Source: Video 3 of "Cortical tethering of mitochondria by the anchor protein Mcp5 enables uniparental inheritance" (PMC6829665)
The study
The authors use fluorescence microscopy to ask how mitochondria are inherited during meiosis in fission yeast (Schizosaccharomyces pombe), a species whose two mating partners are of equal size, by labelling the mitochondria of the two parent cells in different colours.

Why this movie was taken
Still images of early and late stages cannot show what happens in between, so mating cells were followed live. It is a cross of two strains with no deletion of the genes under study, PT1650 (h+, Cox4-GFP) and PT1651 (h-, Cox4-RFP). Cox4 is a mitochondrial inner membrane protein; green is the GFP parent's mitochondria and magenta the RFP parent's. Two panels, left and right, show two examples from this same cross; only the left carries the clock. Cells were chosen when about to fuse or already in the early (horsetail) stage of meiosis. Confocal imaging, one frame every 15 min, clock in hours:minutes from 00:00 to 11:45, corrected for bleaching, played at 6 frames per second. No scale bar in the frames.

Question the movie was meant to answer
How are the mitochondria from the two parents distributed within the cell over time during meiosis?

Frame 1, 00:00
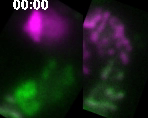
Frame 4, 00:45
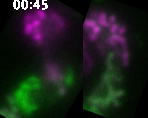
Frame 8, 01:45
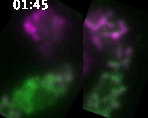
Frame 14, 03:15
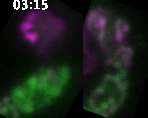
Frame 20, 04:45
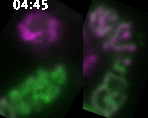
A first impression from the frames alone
A rounded, diffuse RFP body shifts toward the junction just before RFP appears in the partner. In the frames, a smooth rounded RFP body lies beside the dense mitochondrial mass at 00:00, shifts toward the partner at 00:15, is a smaller lobe near the junction at 00:30, and at 00:45 a rounded RFP patch lies within the GFP half. At 01:15 a faint RFP trail spans the gap. The transfer therefore looks like directed passage of a discrete body rather than tubules growing across. Established: after cell fusion the partner nuclei are drawn together by microtubule motors before karyogamy. Inference: RFP mitochondria may have been carried with the moving nucleus or its microtubules, or pushed by a pressure difference when the pore opened. The smooth texture also allows a vacuole, unimported Cox4-RFP, or out-of-focus mitochondria.

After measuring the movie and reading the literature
Early transfer of mitochondrial label to mating partner
In one fission yeast mating pair that the paper shows as an example of unmixed mitochondria, a compact lump of one parent's mitochondrial label crosses the junction within about 15 minutes, more label follows, and over the next hour it spreads through the partner's mitochondria.

The claim rests on one event in one cell, and there is no nuclear or vacuole marker and no frame between 00:30 and 00:45. What moved the material therefore cannot be tested here.

When fission yeast gametes fuse, the paper concludes that the two sets of mitochondria stay apart, held by Mcp5. The left pair of Video 3 is its example of segregation. RFP nevertheless crosses in that pair. A smooth lobe approaches the junction at 00:15-00:30, and at 00:45 a patch lies about 3 um further on, inside the GFP half. RFP there rises from about 6% to 25% of the total. Drift and crosstalk are too small to explain it.

Two corrections to the first reading follow. The large rounded body does not leave as a unit, since haze stays in place. The lobe also carries only part of the label: more arrives after 00:30 than it held, and a continuous trail is seen at 01:15. Some donor loss comes before the partner's gain.

The patch first keeps to the junction side. Near it, RFP does not follow the GFP pattern at 00:45-01:00, does so partly at 01:15-01:30 (0.60, 0.53), and at 01:45 the match extends across the GFP half (0.72 near, 0.90 far). The right pair, already mixed, gives 0.73-0.84 at the start, so the test detects mixing. The likeliest reading is that mitochondria crossed and then fused with the partner's. It is an inference: total RFP at the spread is constant in one mask but falls 11% in another, so slow import of unimported Cox4-RFP is not excluded.

The other time-lapses are mutant crosses and give mixed support. In V8, label in the upper cell rises from 6% to 20% within 30 min, then levels off, but with tubules. In V6 a lump stays at the neck for about three hours. Neither shows the rounded body.

Force remains open. The paper finds that segregation survives loss of dynein and Mmb1. This weakens a microtubule explanation without testing the first minutes. Pressure was not measured.

The event is visible in the Fig 2C kymograph but is not described. Partial mixing in half of wild-type zygotes is reported, and mtDNA recombination in other crosses is known. What is left is the time course in one zygote: a new case of a known kind, with a caution that 'segregated' can include mixed label.

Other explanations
1. Carried with the congressing nucleus or microtubules (about 0.2). For: nuclei are drawn together after fusion (established). Partly mixed zygotes and asci are 10 of 33 in dhc1-delta against 9 of 18 in wild type: in this direction, but small numbers, and the authors credit freed Mcp5 foci. Against: meiotic mitochondria are reported off microtubules and segregation persists without Mmb1. None tests early transfer.
2. Flow or pressure at pore opening (about 0.3). For: abrupt; little structured GFP in the donor half in frames 4-7 (high-pass sd 1.3-1.5, against 6-8 below). Against: RFP continues after 00:45; tethered GFP mitochondria could also explain the asymmetry. No flow measured.
3. Ordinary tubule growth or sliding between frames (about 0.3). For: 01:15 trail; tubules in V8 at the neck. Against: smooth compact lobe at 00:30 and patch at 00:45. Rivals 1-3 concern force or form and are compatible with the best reading.
4. Unimported Cox4-RFP, as an aggregate or pool, later imported (about 0.2). For: smooth texture; total not firmly constant. Against: stays local for at least 30 min and takes a GFP-like local pattern.
5. Vacuole or nucleus carrying RFP (about 0.07): neither would readily relabel mitochondria.
6. Out-of-focus RFP or another cell (about 0.05). For: donor focus shifts in frames 1-3 and much donor loss precedes the gain. Against: RFP later adopts this cell's GFP pattern.
7. Crosstalk or bleach correction as the whole effect (<0.03): R-to-G slope only 0.04-0.08.

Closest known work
Nearest, opened: PMC6829665 (source). Same: half of wild-type zygotes partly mixed (9 of 18); mixing over time plotted. Differs: this pair is called segregated; the early lobe and the later label spread are not described.
PMC8129777, opened (main part). Same: mtDNA recombination and departures from 2:2 imply that parental mitochondria meet. Differs: sequencing of spore colonies in crosses with natural isolates; no imaging.
Not opened, abstract start only: PMC3673945 (microtubules and karyogamy), PMC3718343 (yeast cell fusion review).
S. cerevisiae zygotes mix mitochondria, as summarised in the source's introduction; originals not opened.
Left as new: the time course of early transfer and label mixing in one zygote scored as segregated. Searches found no paper describing it, but cover only open PMC titles and abstracts.

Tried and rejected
My first version said the patch stayed apart for 45 min, spread in a single step at constant total, and matched the donor's loss in time. A check and a recheck of a check went against all three; they are narrowed. Drift and crosstalk were rejected as whole explanations. Raw R-G correlation follows gross shape, so high-pass with shifted controls was used. Frame-2 body centroid was dropped because its mask includes the dense mass. A check's V8 numbers were wrong (array summed over the wrong axis) and replaced by; its V6 part stands. Slow GFP rise in the RFP half has several possible causes and is left open.

